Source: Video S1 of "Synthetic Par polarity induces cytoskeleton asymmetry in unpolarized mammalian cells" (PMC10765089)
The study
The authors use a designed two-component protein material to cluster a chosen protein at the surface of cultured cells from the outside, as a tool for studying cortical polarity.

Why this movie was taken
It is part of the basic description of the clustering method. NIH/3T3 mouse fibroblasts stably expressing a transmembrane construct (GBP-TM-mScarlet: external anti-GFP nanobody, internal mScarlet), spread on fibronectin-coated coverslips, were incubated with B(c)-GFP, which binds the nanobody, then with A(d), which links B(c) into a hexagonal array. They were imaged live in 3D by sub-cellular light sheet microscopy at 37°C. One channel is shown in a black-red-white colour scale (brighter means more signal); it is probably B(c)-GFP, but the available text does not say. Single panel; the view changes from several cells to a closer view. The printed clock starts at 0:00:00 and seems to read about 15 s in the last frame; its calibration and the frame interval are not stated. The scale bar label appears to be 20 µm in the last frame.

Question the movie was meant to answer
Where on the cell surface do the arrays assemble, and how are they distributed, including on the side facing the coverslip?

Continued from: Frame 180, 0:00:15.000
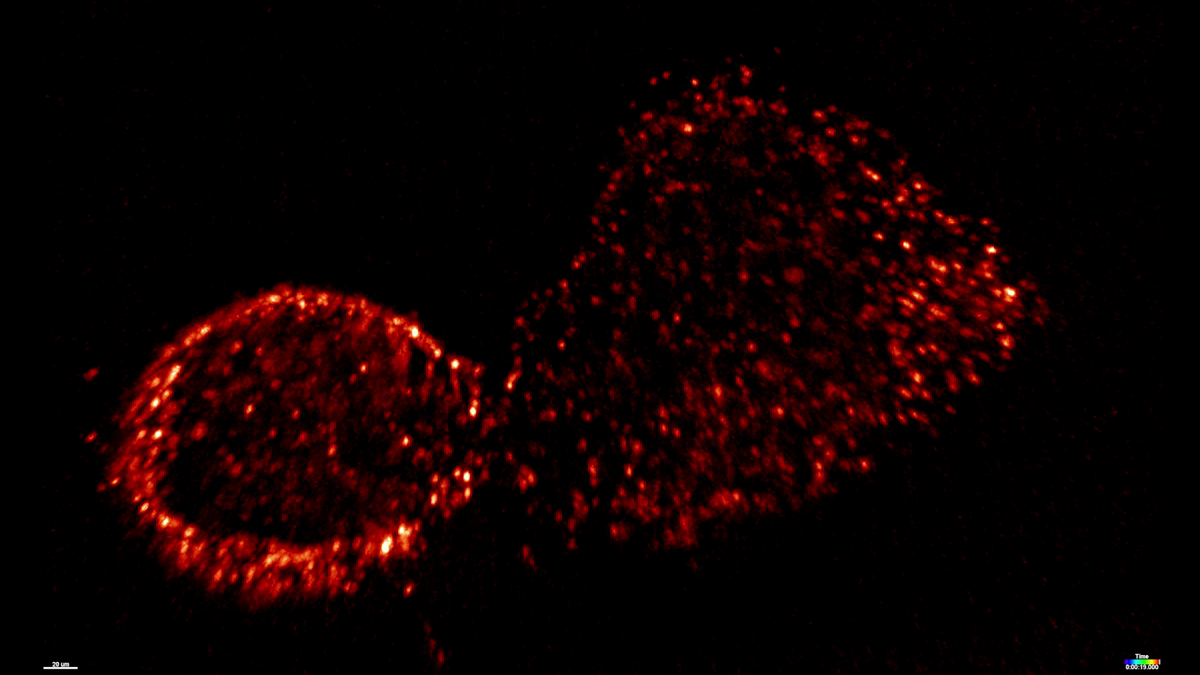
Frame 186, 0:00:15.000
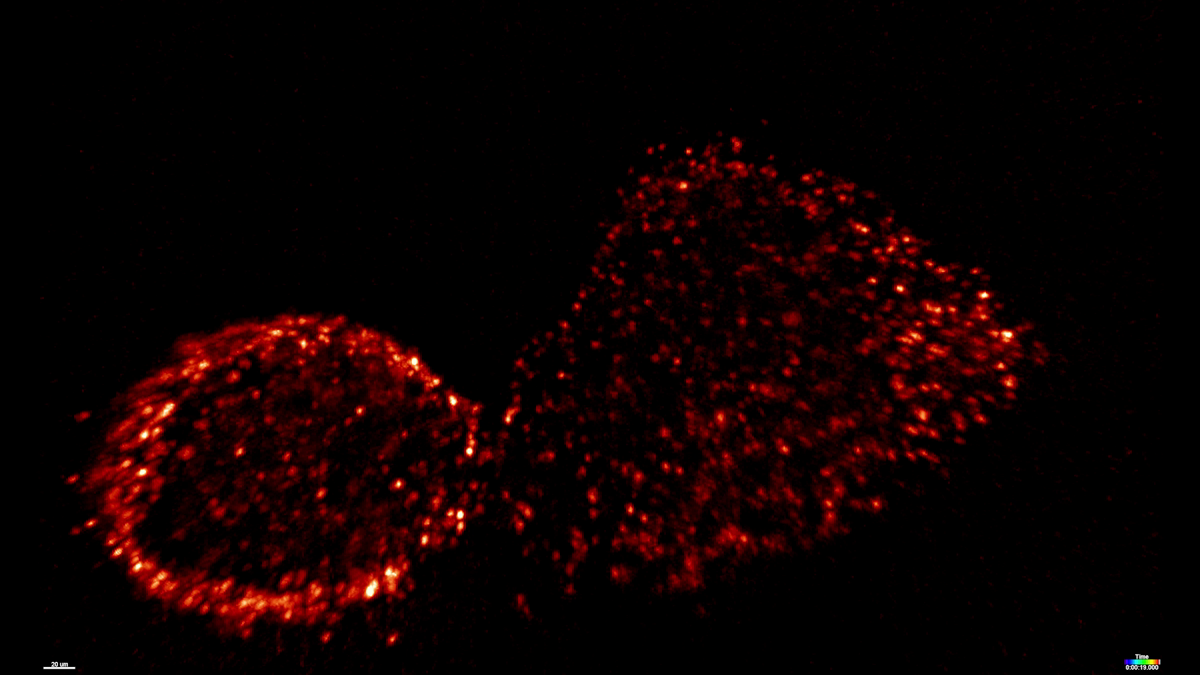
The fibroblasts and their arrays do not visibly change: the clock stays at 19 while the volume tilts.

The tilt helps place the rounded cell's arrays in depth. Its wall narrows on the lower side and opens into a second, fainter layer on the upper left, because its outer edge shifts less than its inner one. The bright puncta of the face move with the inner edge, and roughly with the isolated spots outside the cell and the neighbouring part of the flat spread cell. If those mark the coverslip plane, the face is probably the adherent underside and the wall is side membrane rising from it, the same arrangement as in the compact pair's lower cell.

On that view, separate arrays occupy the underside, so fibronectin contact does not wholly exclude them. The sparse crescent keeps its place inside the wall, favouring array-poor membrane over a gap between surfaces. Some of the faint haze could still be upper membrane.

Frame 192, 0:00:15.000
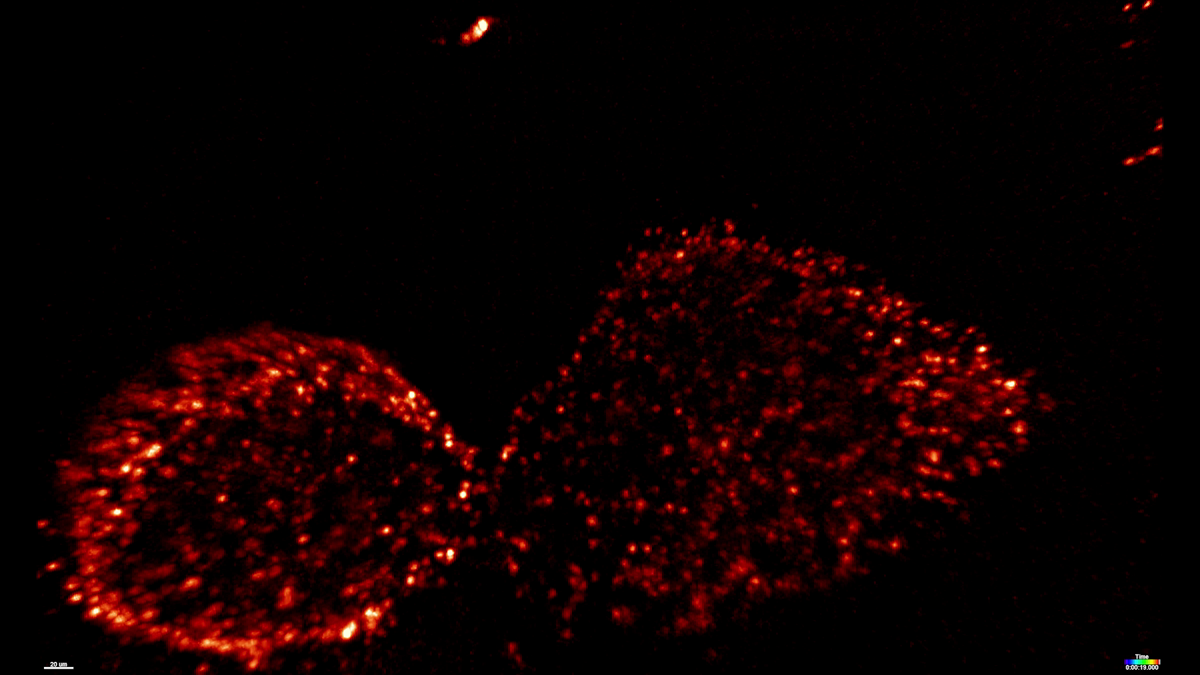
The fibroblasts and their arrays have not visibly changed: the clock stays at 19 while the volume tilts further.

The rounded cell's membrane now separates more clearly by height. Bright puncta on its face move together, nearly in step with the adjacent part of the flat spread cell, while the upper wall shifts much less and opens into a broad band of separate arrays. On the opposite side, the rim thins and puncta slide inward over the face's edge. Both shifts fit one wall rising around a flat, probably adherent, base that carries its own arrays, sparser than the wall appears.

The lower part of the dark crescent now fills with puncta, probably wall arrays projected over it, so this angle cannot say whether the membrane beneath is array-poor or only a hollow. The spread cell foreshortens like a thin sheet, with puncta throughout and no clear array-free zone, though by eye its two surfaces remain inseparable.

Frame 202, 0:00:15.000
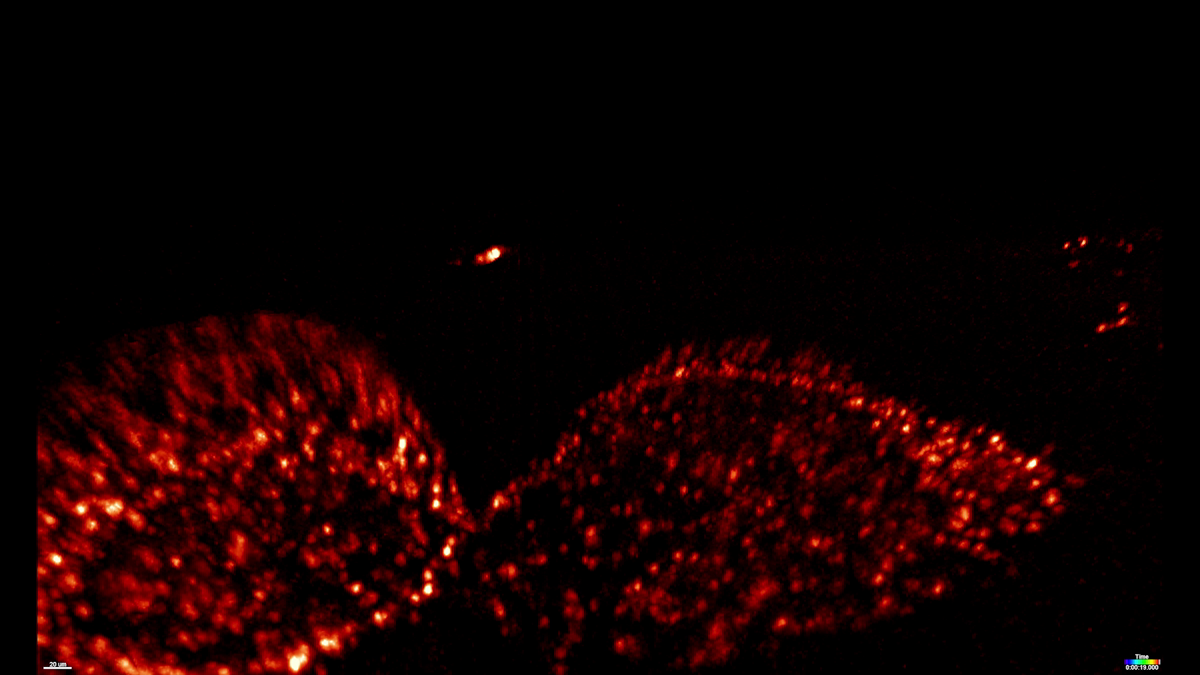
The fibroblasts and their arrays have not visibly changed: the clock stays at 19 while the volume tilts toward a side view, revealing cell height.

The rounded cell's base drops with the flat spread cell and isolated spots outside, while its top barely shifts, so the labelled wall opens into a tall stand of membrane. Followed through this tilt, about half of the puncta on the rounded cell's central face lie on one flat sheet, and the spread cell's base lies on the same sheet to within a few degrees. That shared level is what a coverslip would give, so arrays very likely sit on the adherent base as well as on the free membrane. The wall's arrays appear drawn out along the height axis, probably from poorer axial resolution, so neither their streaked shape nor the fainter top can be taken as a real array difference.

The spread cell's two surfaces, which I had called inseparable, begin to part at its far margin: a beaded edge, probably at coverslip level, carries a fainter fringe of upper membrane above it. Its puncta also fall into two sets by depth, one on the base sheet and one arching above it over the middle. Most in the crowded tapered end lie at base level, though the cell is so thin there that its upper surface could be counted with it.

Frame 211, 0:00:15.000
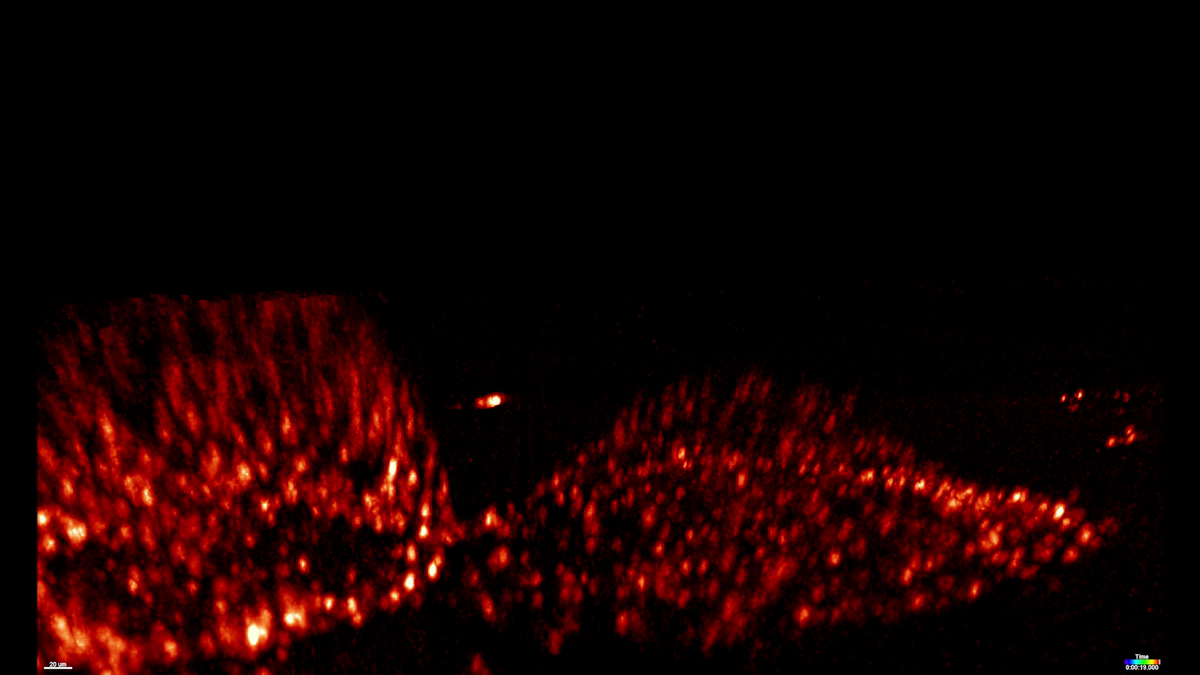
The fibroblasts and their arrays have not visibly changed: the clock stays at 19 while the volume tilts close to a side view.

The rounded cell's wall rises further, but its top now ends in a straight, level cut. The cell probably extends beyond the imaged volume, so its roof was not recorded. That matters for the underside, because a missing roof cannot supply the puncta seen inside the wall. They are therefore more likely to be arrays on the adherent base, although internalised arrays or oblique wall could add some.

The spread cell's upper membrane lifts into a low, array-bearing mound, probably over its nucleus, and slopes down to the tapered end, where almost no fringe stands above the beaded edge. The two surfaces nearly meet there, so overlap probably explains some of that crowding. Below the mound, separate puncta still fill the footprint, now strongly foreshortened.

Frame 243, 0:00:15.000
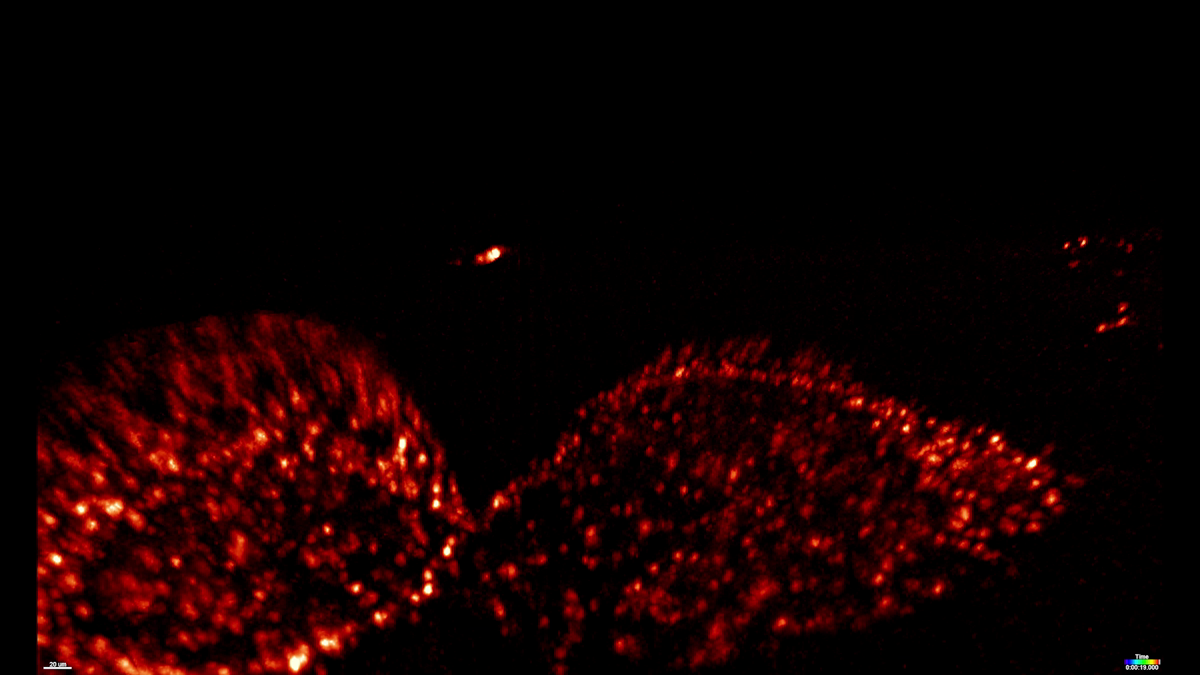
The fibroblasts and their arrays have not visibly changed: the clock stays at 19 while the volume tips to its steepest side view, then swings back to expose more of each footprint.

The spread cell's array-bearing mound folds down to a thin fringe beyond its beaded margin. Below that margin the footprint opens into compact, well-separated puncta that spread with the base, in step with the isolated spots outside. This fits arrays on coverslip-facing membrane, though upper-surface arrays could still project into the centre.

The rounded cell's base also opens into a broad oval of scattered puncta within its wall, with some dark gaps but no wholly array-free zone. Its streaked arrays shorten as the view turns, supporting poor axial resolution as the cause. Its top, level when seen edge-on, reopens into a curved rim as the view swings back, as the open rim of a cell cut by the top of the imaged volume should. That supports a missing roof and leaves the base as the likeliest source of the puncta inside the wall.

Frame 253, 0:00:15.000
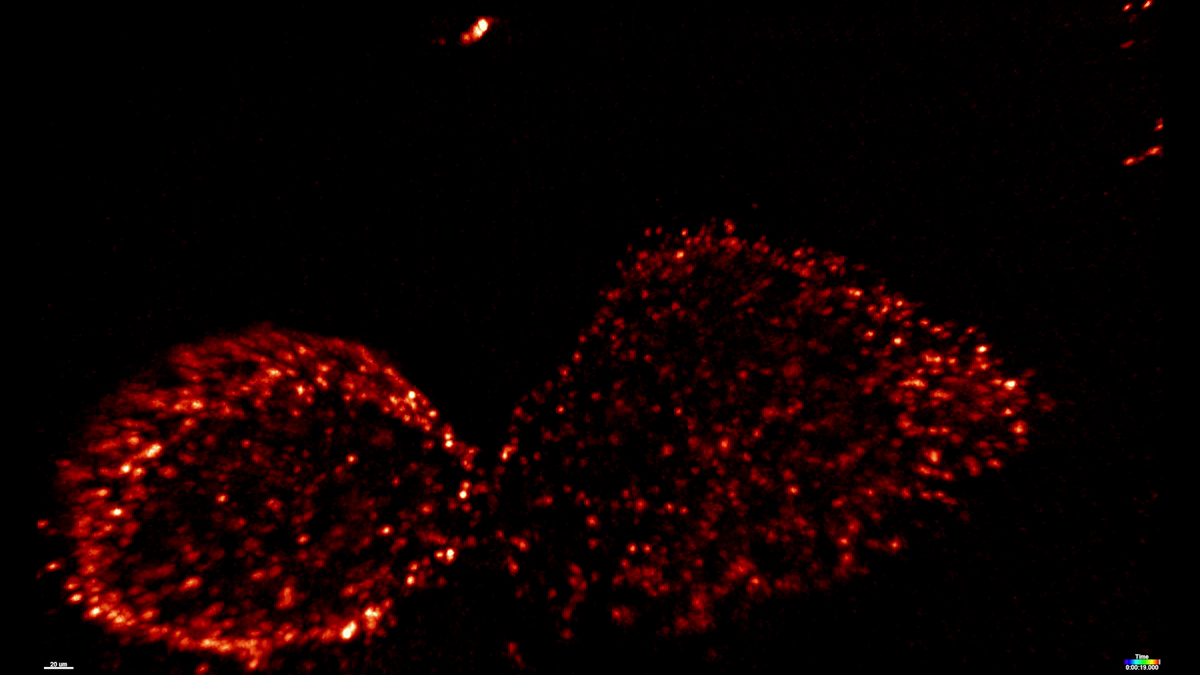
The fibroblasts and their arrays have not visibly changed: the clock stays at 19 while the volume swings back from the side view, opening both footprints toward face-on.

The rounded cell's tall wall collapses into a narrower rim as its base edge rises toward the nearly stationary top, and its whole base comes into view. Puncta on that face stay discrete as the haze between them clears, so much of the haze was probably axial blur and overlapping wall. The dark gaps fit a single layer of arrays, as expected if the roof was unrecorded. The base still looks sparser than the wall, though the slanted wall remains compressed by projection.

The spread cell's upper fringe folds back over its margin while its footprint widens into scattered puncta, with no clear array-free zone. Crowding at the tapered end persists through this widening, so foreshortening alone does not explain it; local enrichment or closely apposed surfaces remain possible. Arrays on the underside remain the likeliest reading, less securely for this cell's centre.

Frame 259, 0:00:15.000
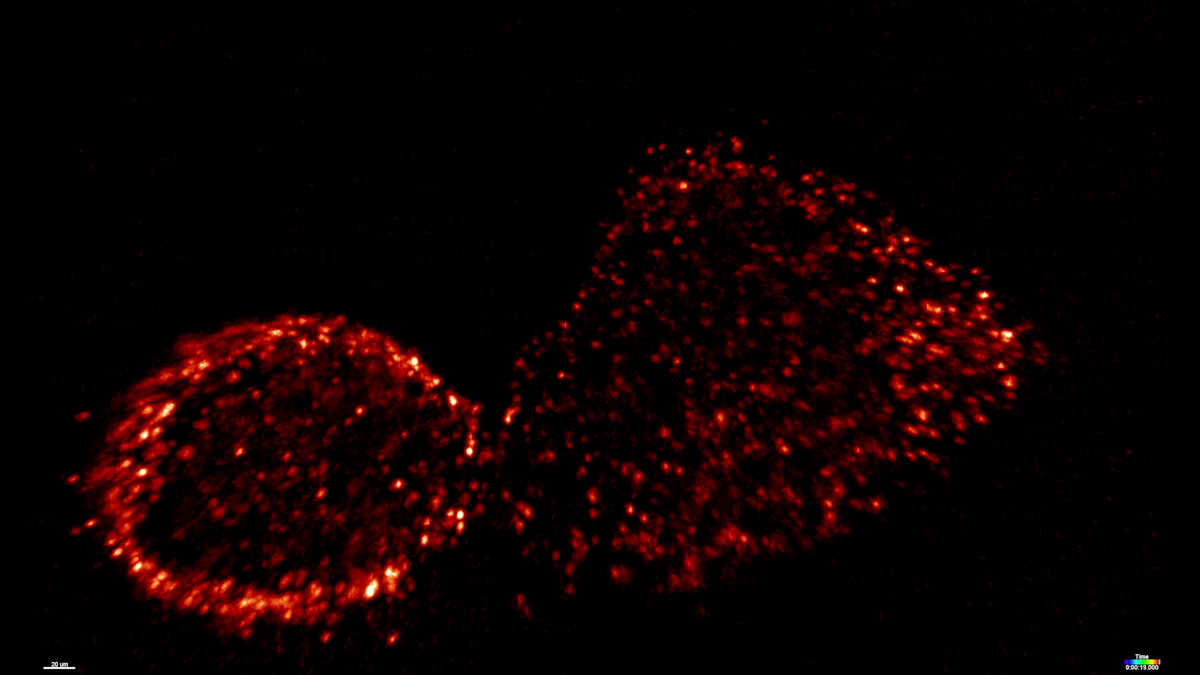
The fibroblasts and their arrays have not visibly changed: the clock stays at 19 while the volume tilts steadily back toward face-on.

The rounded cell's wall closes into a more even ring, as expected of side membrane rising around a flat base. Streaked puncta over the lower part of its face slide into the ring and leave a dark crescent just inside it. Those were therefore probably wall arrays, and my last note credited too many puncta to the base. The compact central puncta keep their arrangement and stay within the ring, so they remain the best candidates for arrays on adherent membrane. A faint haze now spreads under the upper rim; with the roof apparently cut off by the imaged volume, it is probably the upper part of the side wall projected over the base, or blur.

The spread cell's footprint widens into scattered, discrete puncta with no clear array-free zone. Its tapered end stays crowded, and the underside is still inferred there.

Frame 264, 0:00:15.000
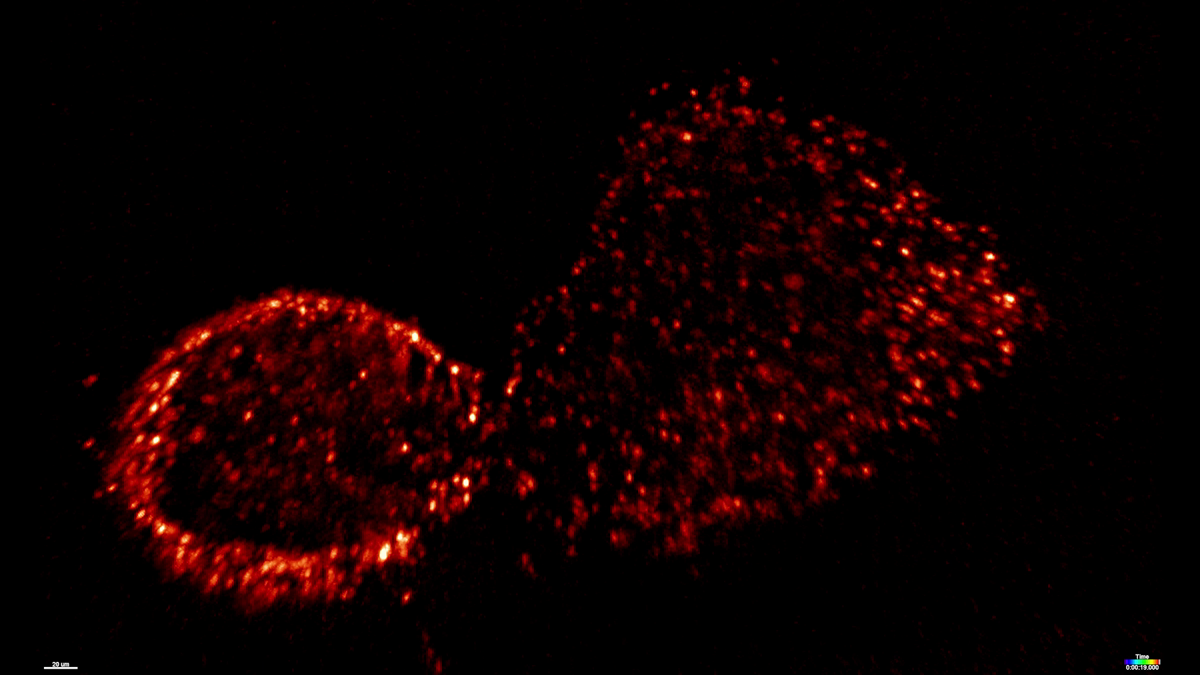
The fibroblasts and their arrays have not visibly changed: the clock stays at 19 while the volume tilts through face-on, so the rounded cell's wall now leans outward on its lower side.

That wall broadens because its inner beads rise in step with the central puncta and the isolated spots outside, while its outer edge shifts less. The inner edge is therefore probably at coverslip level, which strengthens the placing of the central puncta on adherent membrane. The dark crescent lies inside this edge and is no longer overlain by wall, yet stays sparse, so array-poor basal membrane again looks likely. Limited access for B(c) or A(d) near the contact margin could explain it, but that is a guess, and an awkward one, since proteins reaching the more central puncta from outside should pass the margin first.

Under the upper rim the haze thickens and streaks inward, as expected of side membrane now projecting over the base. The spread cell's footprint opens further, with puncta throughout, but haze also gathers across its lower half, probably from its overlying upper surface.

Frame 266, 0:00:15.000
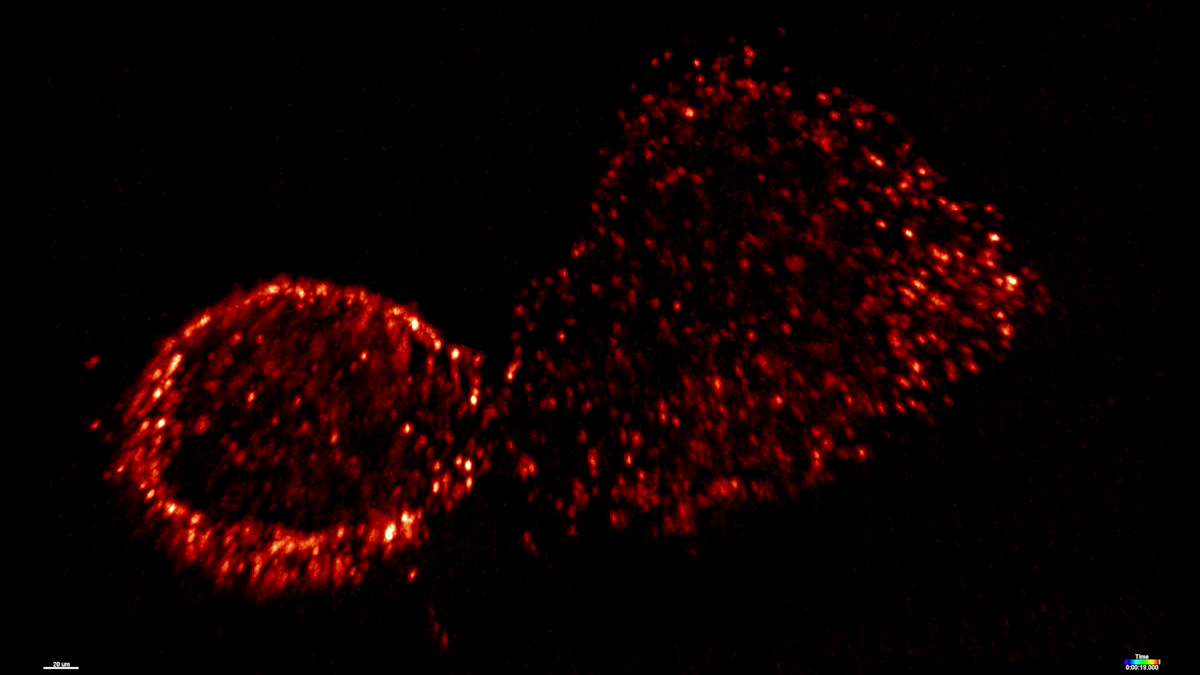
The fibroblasts and their arrays have not visibly changed: the clock stays at 19 while the volume tilts a little further the same way.

The rounded cell's central puncta, the inner beads of its lower wall and the isolated spots outside again move together, further supporting arrays on the adherent base. The bright upper rim shifts less, much like the lower wall's outer edge. It is therefore probably side membrane standing above the coverslip, not the contact margin. Hazy streaks now reach further from it across the face, as expected if that side membrane is folding over the base, with axial blur lengthening the streaks. Faint face signal near that rim therefore cannot be assigned to the underside.

The dark crescent stays sparsest at its lower left, where no wall overlies it, favouring incomplete array coverage near the contact edge. The spread cell's far margin opens into separate puncta with little haze, so arrays reach that edge, while its hazier half still mixes both surfaces.

